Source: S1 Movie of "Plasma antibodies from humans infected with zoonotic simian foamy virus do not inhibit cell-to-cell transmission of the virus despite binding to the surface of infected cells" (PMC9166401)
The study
The authors study how simian foamy viruses, retroviruses passed from apes to humans, move between cultured cells, where the viral envelope protein (Env) is located, and how plasma antibodies from infected people act on the virus and on infected cells.

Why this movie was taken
It gives a live view of an infected culture. BHK-21 cells (hamster kidney line) infected with CI-PFV-GFP, a laboratory-adapted chimpanzee foamy virus clone with GFP fused to Env, were mixed with uninfected BHK-21 cells so that about 5% expressed GFP, and seeded at 3000 cells per well of a 96-well plate. No plasma treatment is mentioned for this movie. Single panel: grey is phase contrast showing all cells; green is GFP, marking cells that express the viral fusion protein. IncuCyte imaging, 4x objective, one image per hour over 4 days, played at 4 frames per second; clock at lower right. Field 4.34 x 3.25 mm; scale bar 1.00 mm.

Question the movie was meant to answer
What happens over time to infected and uninfected cells growing together, including when they come into contact?

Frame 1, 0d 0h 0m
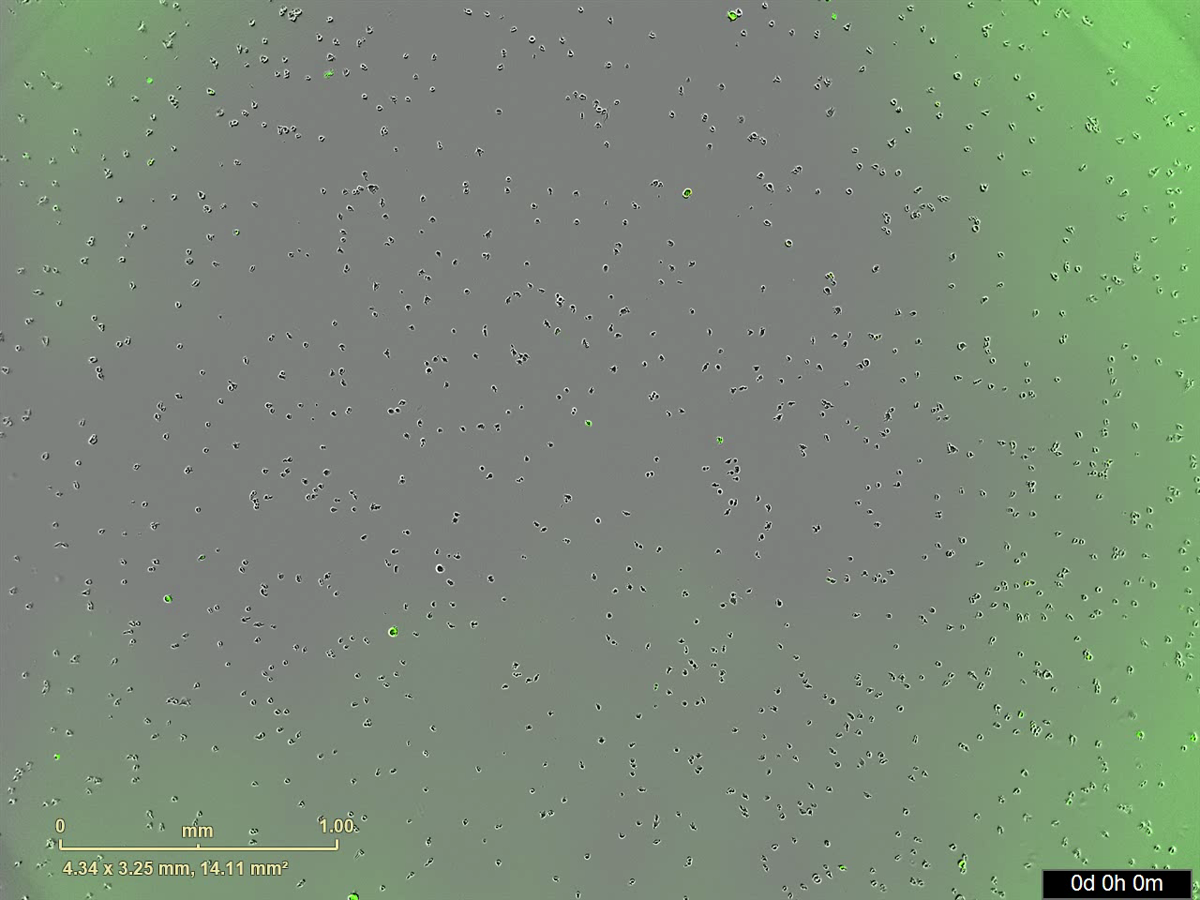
This is a coculture of hamster BHK-21 fibroblast-like cells, a few of which carry a replicating chimpanzee foamy virus. The infected cells make Env tagged with GFP, so the signal reports viral protein expression; recently infected cells may still be dark. In other work, foamy virus Env is largely held in the endoplasmic reticulum, where much of the budding occurs, but some reaches the cell surface. Env on virions fuses the viral and cellular membranes during entry, and at the surface it can fuse an infected cell to its neighbour, producing a multinucleated syncytium. The experiment asks whether infection spreads as the cells divide and meet, and what contact does to both partners.

For now the culture is newly seeded and contacts are scarce: small, compact cells, many still rounded and few well spread, lie singly or in twos and threes with bare plastic between them. Scattered single cells are clearly GFP-positive, visibly fewer than the nominal 5%, probably because weak expressors are hard to detect. A few positives look larger than their neighbours, perhaps rounded or already fused cells, which this magnification cannot resolve. The broad glow toward the well edges is background, not Env. With so few contacts, cell-to-cell fusion has little opportunity yet.

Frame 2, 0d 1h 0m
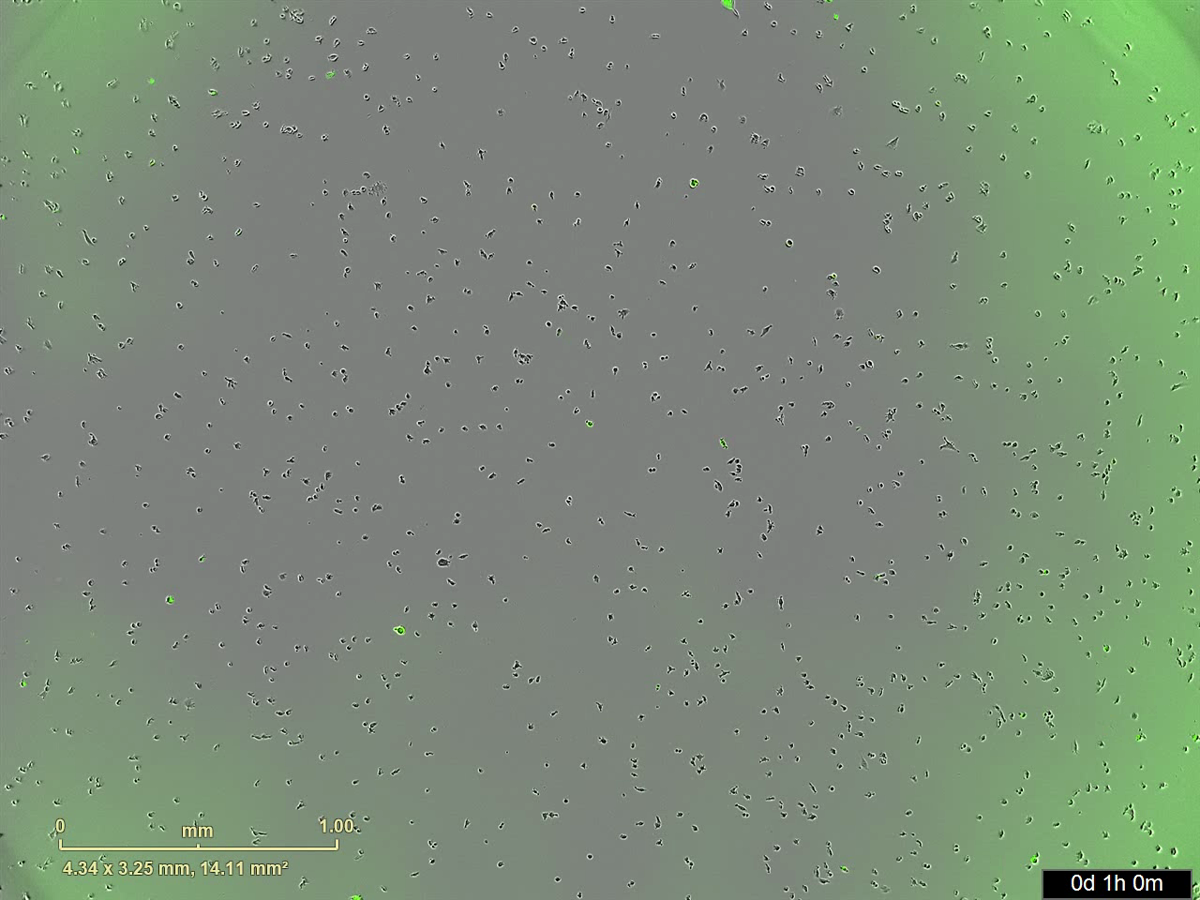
The cells are attaching and beginning to spread, and infection has not visibly advanced. Many that were compact an hour ago are now slightly elongated or angular with short extensions. Integrins are probably gripping adsorbed serum proteins while actin pushes out the cell margin, as in other freshly seeded fibroblast-like cells. Some cells have also changed position, through crawling or because they were not yet firmly anchored.

Infected cells seem to take part: one large Env-GFP-positive cell has lost some of its rounded outline and gained a small protrusion, so expressing the viral protein has not stopped it from adhering. A large GFP-negative cell nearby has also flattened, so large size alone does not identify infected or fused cells.

Env-GFP remains confined to scattered individual cells, with no clear spread to neighbours. An hour is too short to expect new infections to produce detectable Env, and gaps still separate most cells, which limits any fusion.

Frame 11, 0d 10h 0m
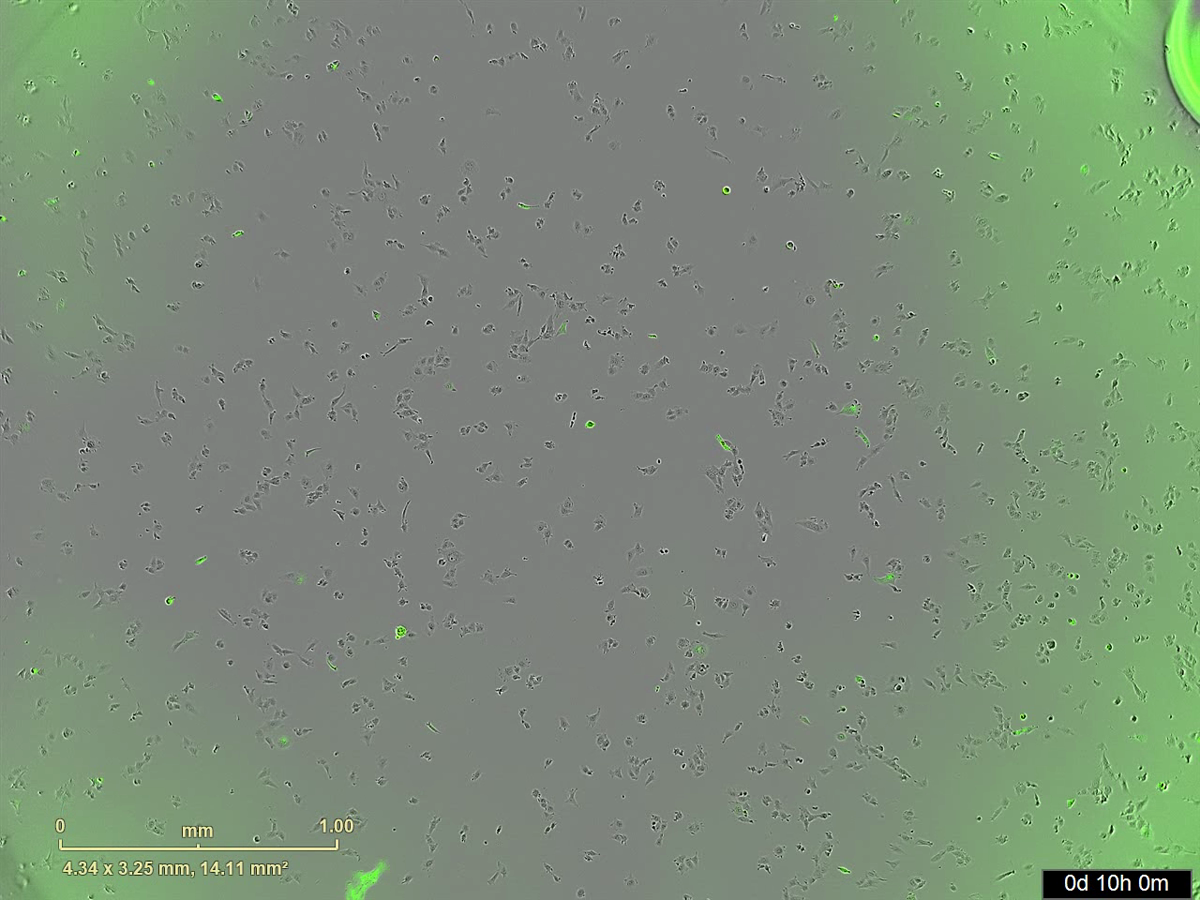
The cells have settled and spread, bringing many into contact, while Env-GFP has become detectable in more of them. Most are now flat, angular or spindle-shaped and lie in small groups. Crawling and spreading build these groups, and early divisions probably contribute, since compact pairs resembling new daughters are scattered about.

More Env-GFP-positive cells emerge mainly in the later hours, many of them dim, spread and separate from the brighter ones. This fits cells infected before seeding that are now accumulating Env more than transmission in the well, because a new infection would need entry, integration and viral gene expression; foamy virus integration generally also requires mitosis.

Several elongated positives confirm that infected cells can spread, but the large one I described earlier has stayed compact and in place, making it poor evidence for that. Some positives now touch negative neighbours, giving Env its chance to fuse them, but no clear syncytium has formed.

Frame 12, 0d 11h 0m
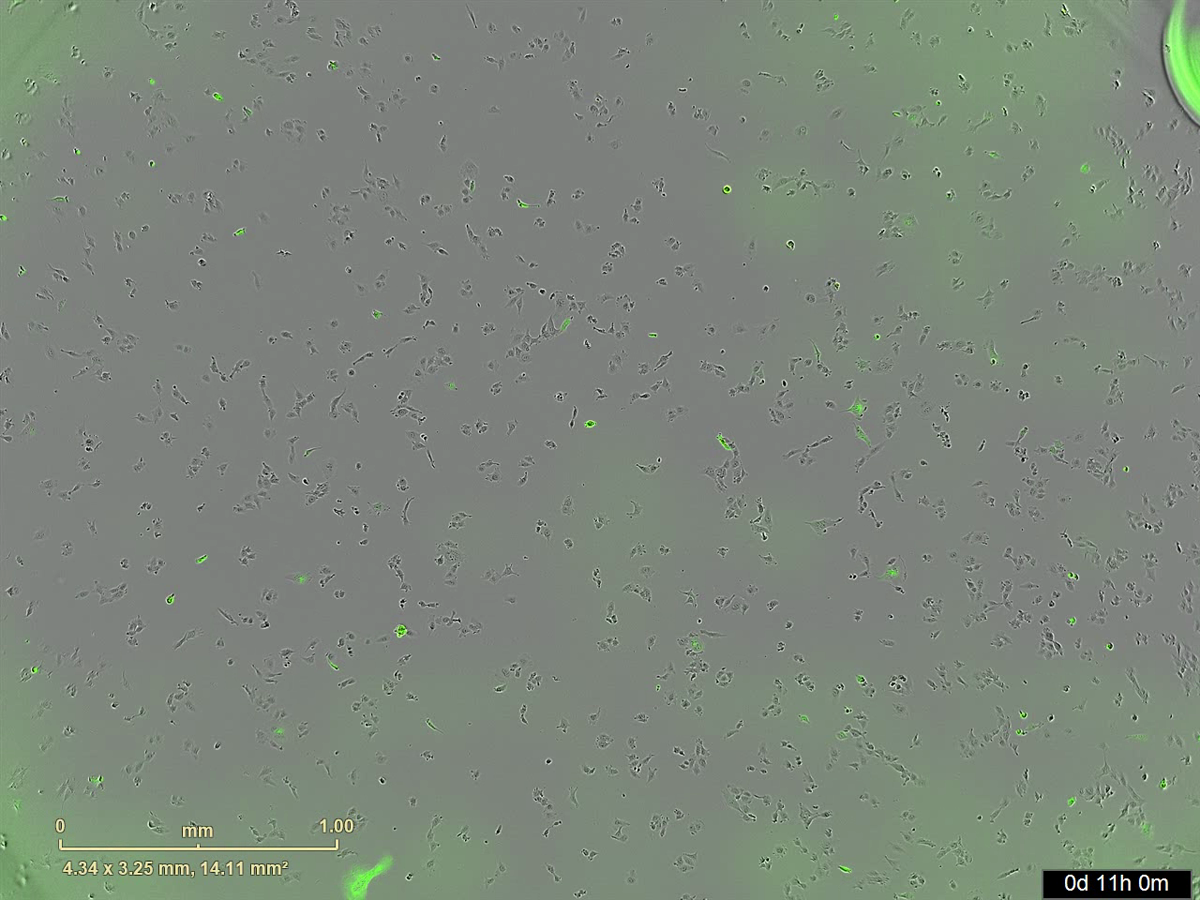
Infected cells continue to build up detectable Env while the whole culture crawls and reshapes, but one hour has brought no clear fusion. A few cells that were dark now show faint Env-GFP, including a star-shaped cell beside a negative neighbour and a spindle-shaped one elsewhere. The background glow has shifted, so cells newly visible near the well edge may only have become easier to see. Those in areas that were already dark more probably crossed the detection threshold, still consistent with infection before seeding.

One bright, well-spread Env-positive cell has extended sharper, longer processes, and a neighbouring elongated positive has stayed spread. Making Env therefore leaves them able to remodel actin and adhesions, as their negative neighbours do. The large compact positive remains in place, and the positives touching negative cells have not visibly merged with them. Contact alone has not yet produced a recognisable syncytium, perhaps because little Env has reached the surface.

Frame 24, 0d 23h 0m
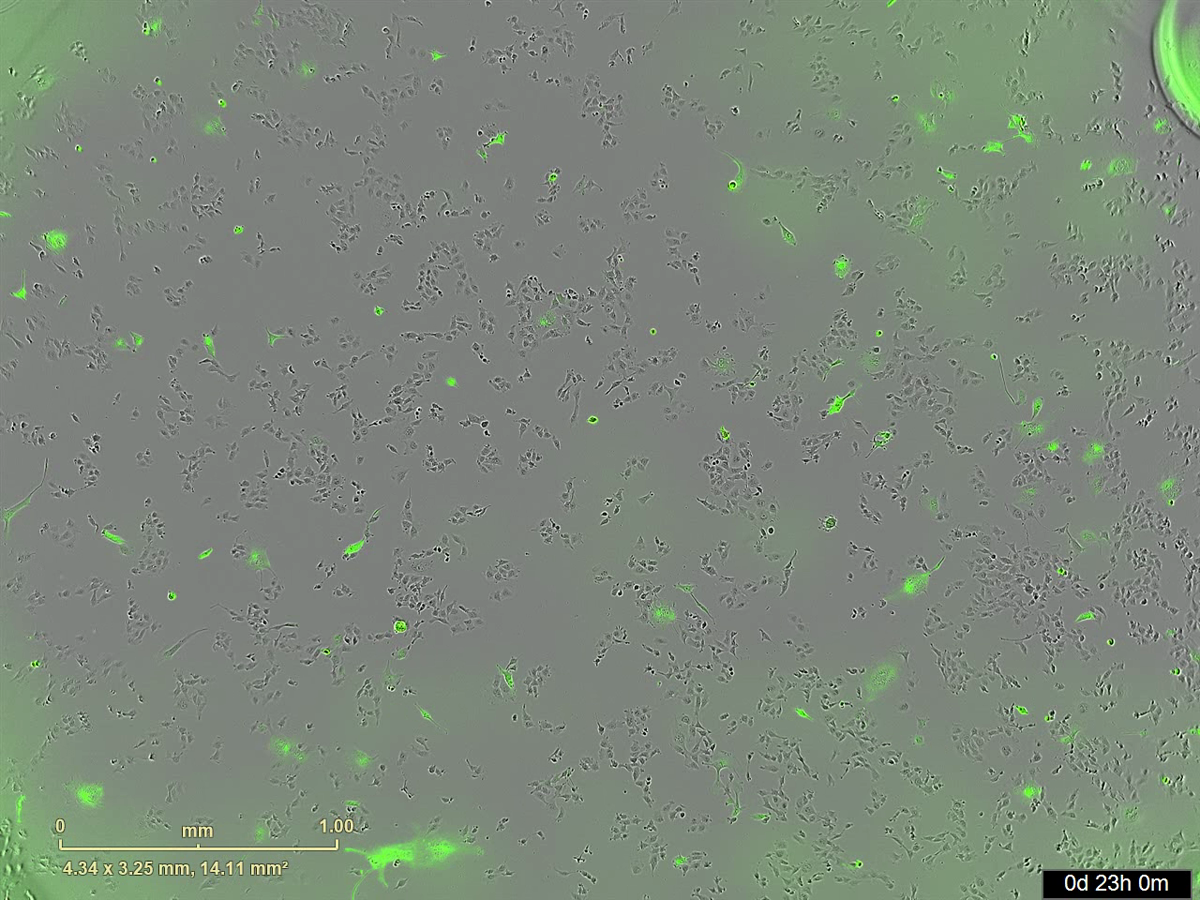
The culture is moving from isolated infected cells to larger Env-positive bodies, while the negative cells multiply around them. The negative groups have become denser, though bare plastic remains, so division is supplying both more contacts and the mitoses that foamy virus integration generally needs. Env-GFP builds steadily throughout these twelve hours: detectable positive bodies about double, from roughly 50 to 110, but the area they cover rises more than fivefold. Infected cells are therefore brightening and enlarging more than they are multiplying.

Several positives have become much broader than single neighbours, some rounded with mottled interiors and others drawn into long processes. These are the first good candidates for syncytia: Env reaching the surface probably fuses cells, and the merged cytoplasm then shares Env-GFP. Hourly images do not resolve the merging or the nuclei, so spreading or enlargement of single cells remains possible. Some of the extra positives may be daughters of infected cells or late expressors, rather than new infections.

Some compact positives have stayed put, but others have spread, so a rounded state is not always an end state. Most negative cells look unaffected.

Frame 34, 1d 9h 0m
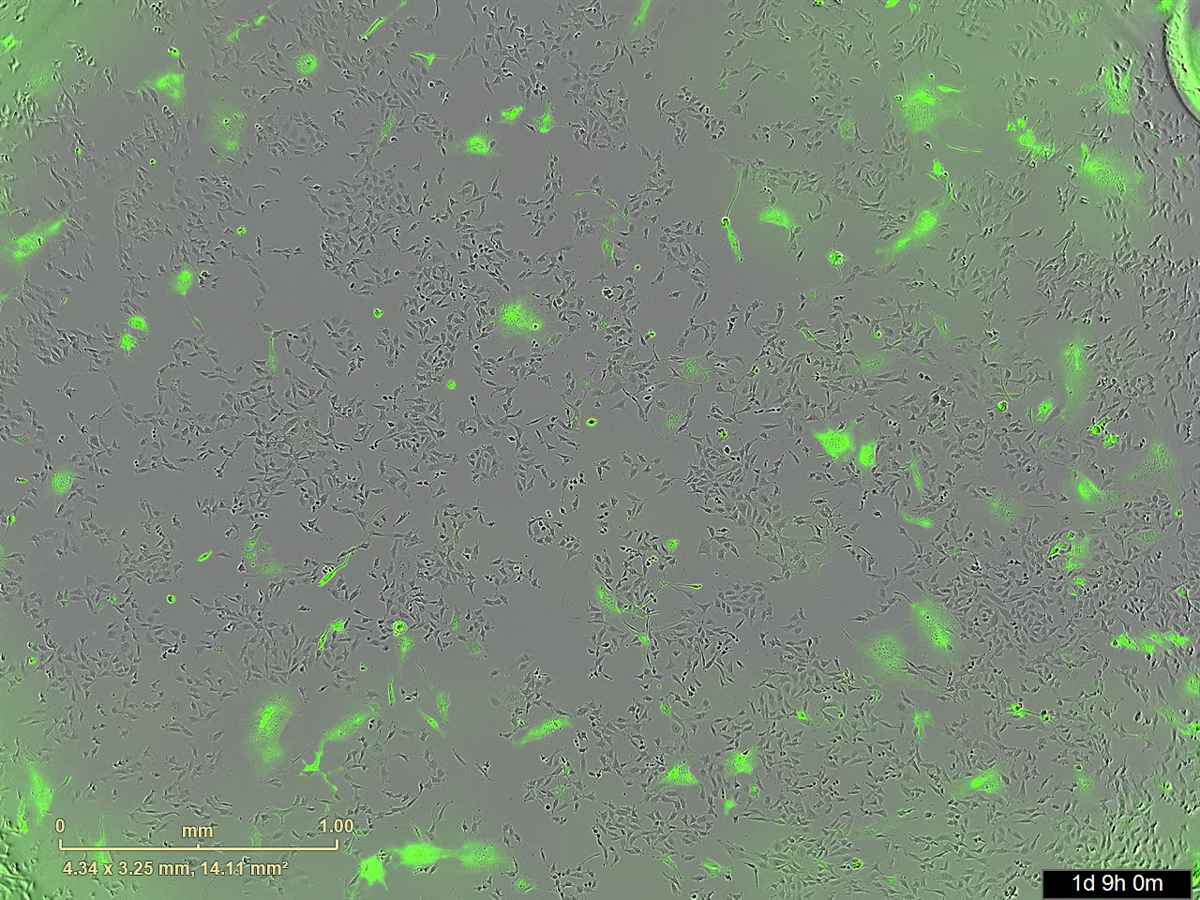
The infected cells are now very probably forming syncytia. Over ten hours many Env-GFP-positive bodies grow to several times a BHK-21 cell's area, some reaching 200–300 µm, too fast and too large for ordinary single-cell growth. Their signal brightens as they expand, suggesting that absorbed neighbours supply cytoplasm while Env synthesis continues. Two positives that touch at 1d 0h appear as one oval body by about 1d 4h and stay one to 1d 9h, a good candidate for fusion. The angular body beside it enlarges steadily among negative cells, then lies next to the oval without clearly merging, so fusion is not instant at every contact.

Many syncytia still crawl and extend tapered arms. The bright mass near the well's lower edge has separated into a compact star-shaped body beside two linked ones, so it was either touching cells or a syncytium pulled apart.

Rounding has also begun. One mottled positive contracts after about 1d 4h and stays rounded. Near the right edge, another rounds up at 1d 7h and is a cluster of small bright lobes at 1d 8h–9h; abnormal division of a multinucleated cell and death both fit. Several small compact positives never grow and may be arrested or dead. Negative cells keep multiplying, bringing more potential fusion partners close.

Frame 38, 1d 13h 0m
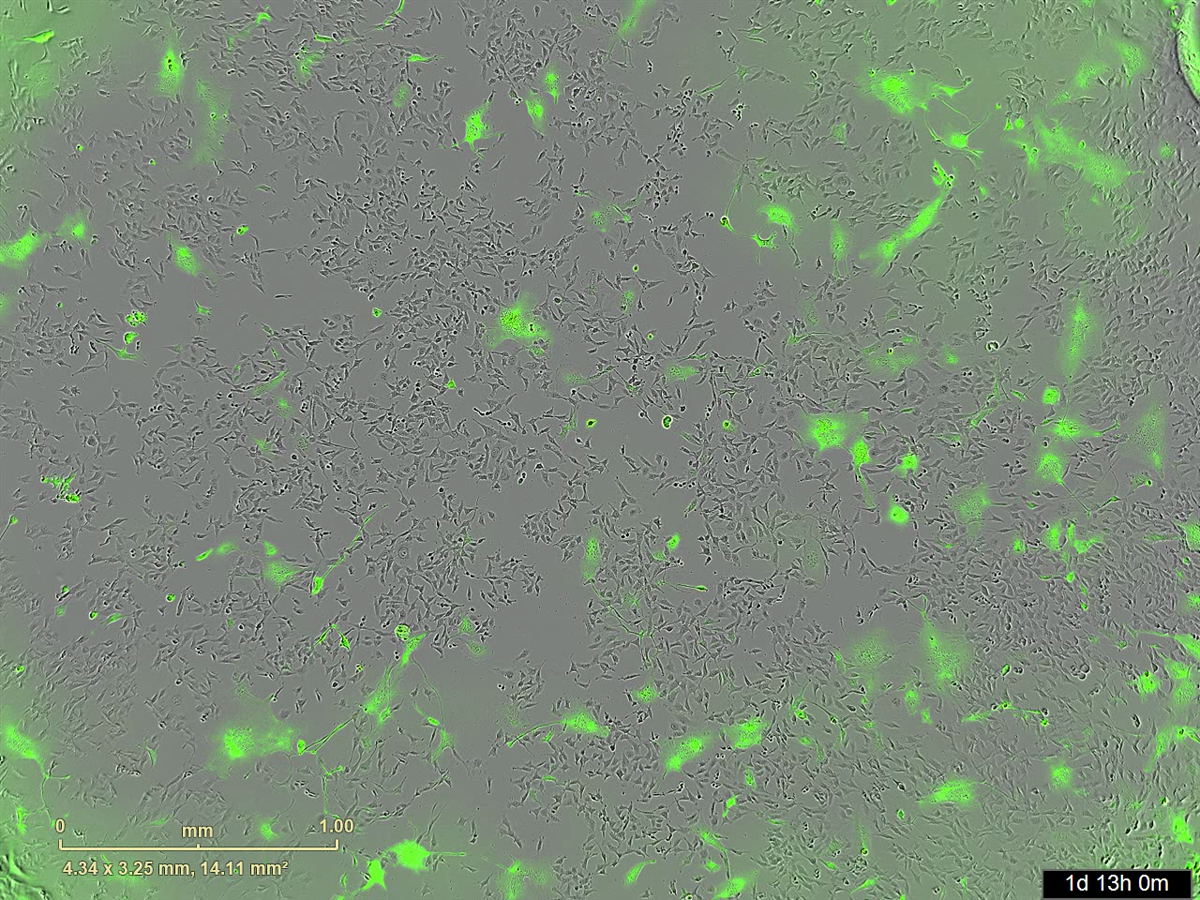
Syncytia are reorganizing more than enlarging over these four hours, and Env-GFP brightens in additional smaller bodies. Near the right edge, a row of closely packed positive cells gives way within about two hours to fewer, broader bodies. Fusion between infected neighbours probably contributes, though crowding hides the membranes. Other contacts remain unmerged: the angular body and its elongated neighbour keep separate outlines while the neighbour draws out a tail and shortens again. At the lower edge, the two linked bodies crawl apart, drawing their link into a thin tether that breaks by 1d 13h. They may never have fully fused, or one syncytium may have pulled itself in two.

Large syncytia still pull and polarize as units, one drawing out a long tapered arm, so their shared cytoskeleton probably remains active. Two slender positives contract into compact, brighter bodies, perhaps partly because the same Env is concentrated in thicker cells.

Rounding and fragmenting look more like abnormal division than death. The lobed cluster near the right edge gives way to one flat, spread positive by 1d 10h, as if division had failed. Toward the left edge, two neighbouring positives round up by 1d 11h and are clusters of small bright pieces an hour later, with a flattened positive beneath them by 1d 13h. Negative cells keep filling the gaps.

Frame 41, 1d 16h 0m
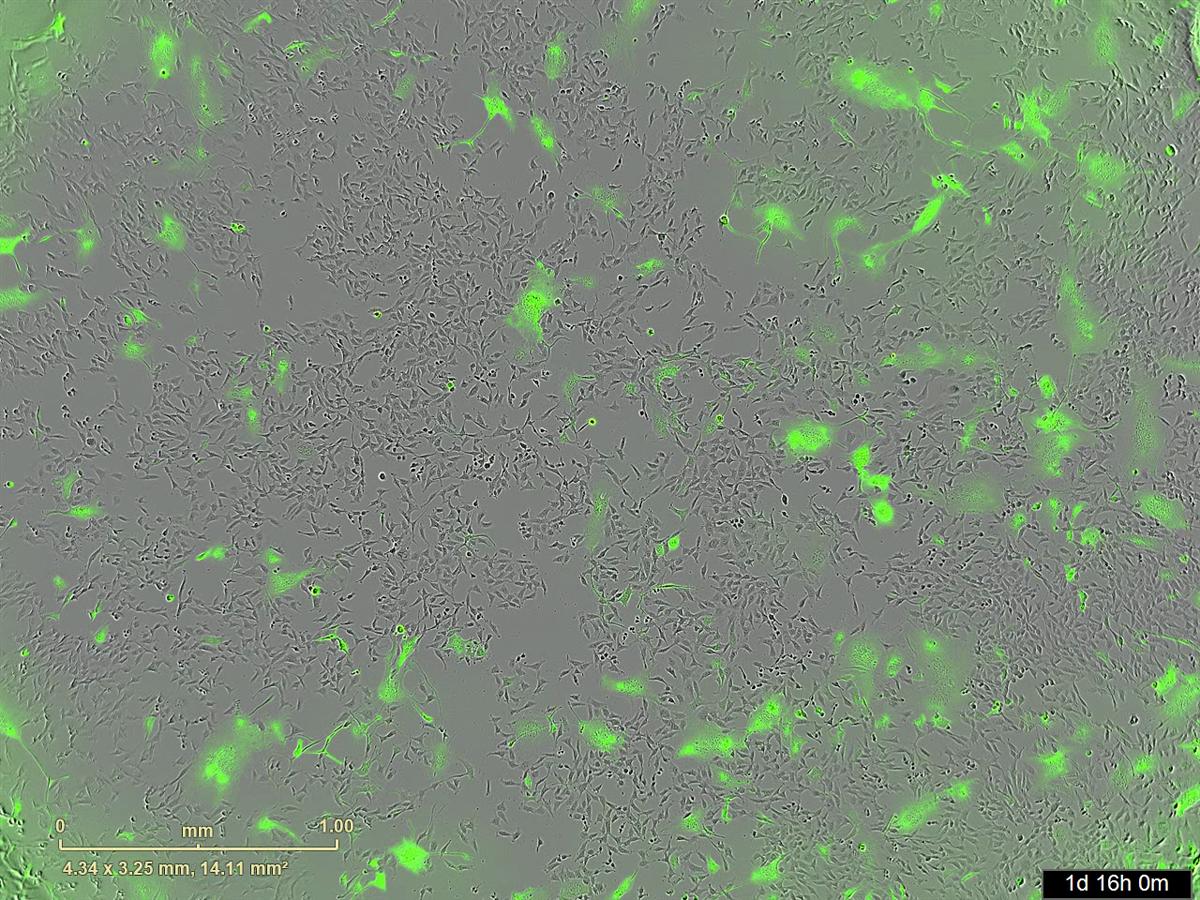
Contacts are multiplying between Env-positive cells, but they do not all mature into fusion. The elongated neighbour of the angular syncytium shortens its tail and now forms a chain with two other bright bodies, though narrow necks still separate them. Farther toward the right edge, two broad positives close the gap between them and now look almost continuous, a better fusion candidate, although the membranes are unresolved. Env may need enough surface density and close membrane apposition before a fusion pore opens and widens.

The large mass toward the upper right separates into distinct bodies, so it was probably touching cells, or a syncytium pulled apart by its own contractility. Some broad, dim syncytia spread and fade, perhaps as Env-GFP thins over a flatter area.

The clusters of pieces near the left edge give way by 1d 15h–16h to flattened, Env-positive cells with long processes. Abnormal, multipolar division with daughters respreading explains this better than death, and division could also spread Env expression to new bodies without any new infection. Most negative cells still look healthy.

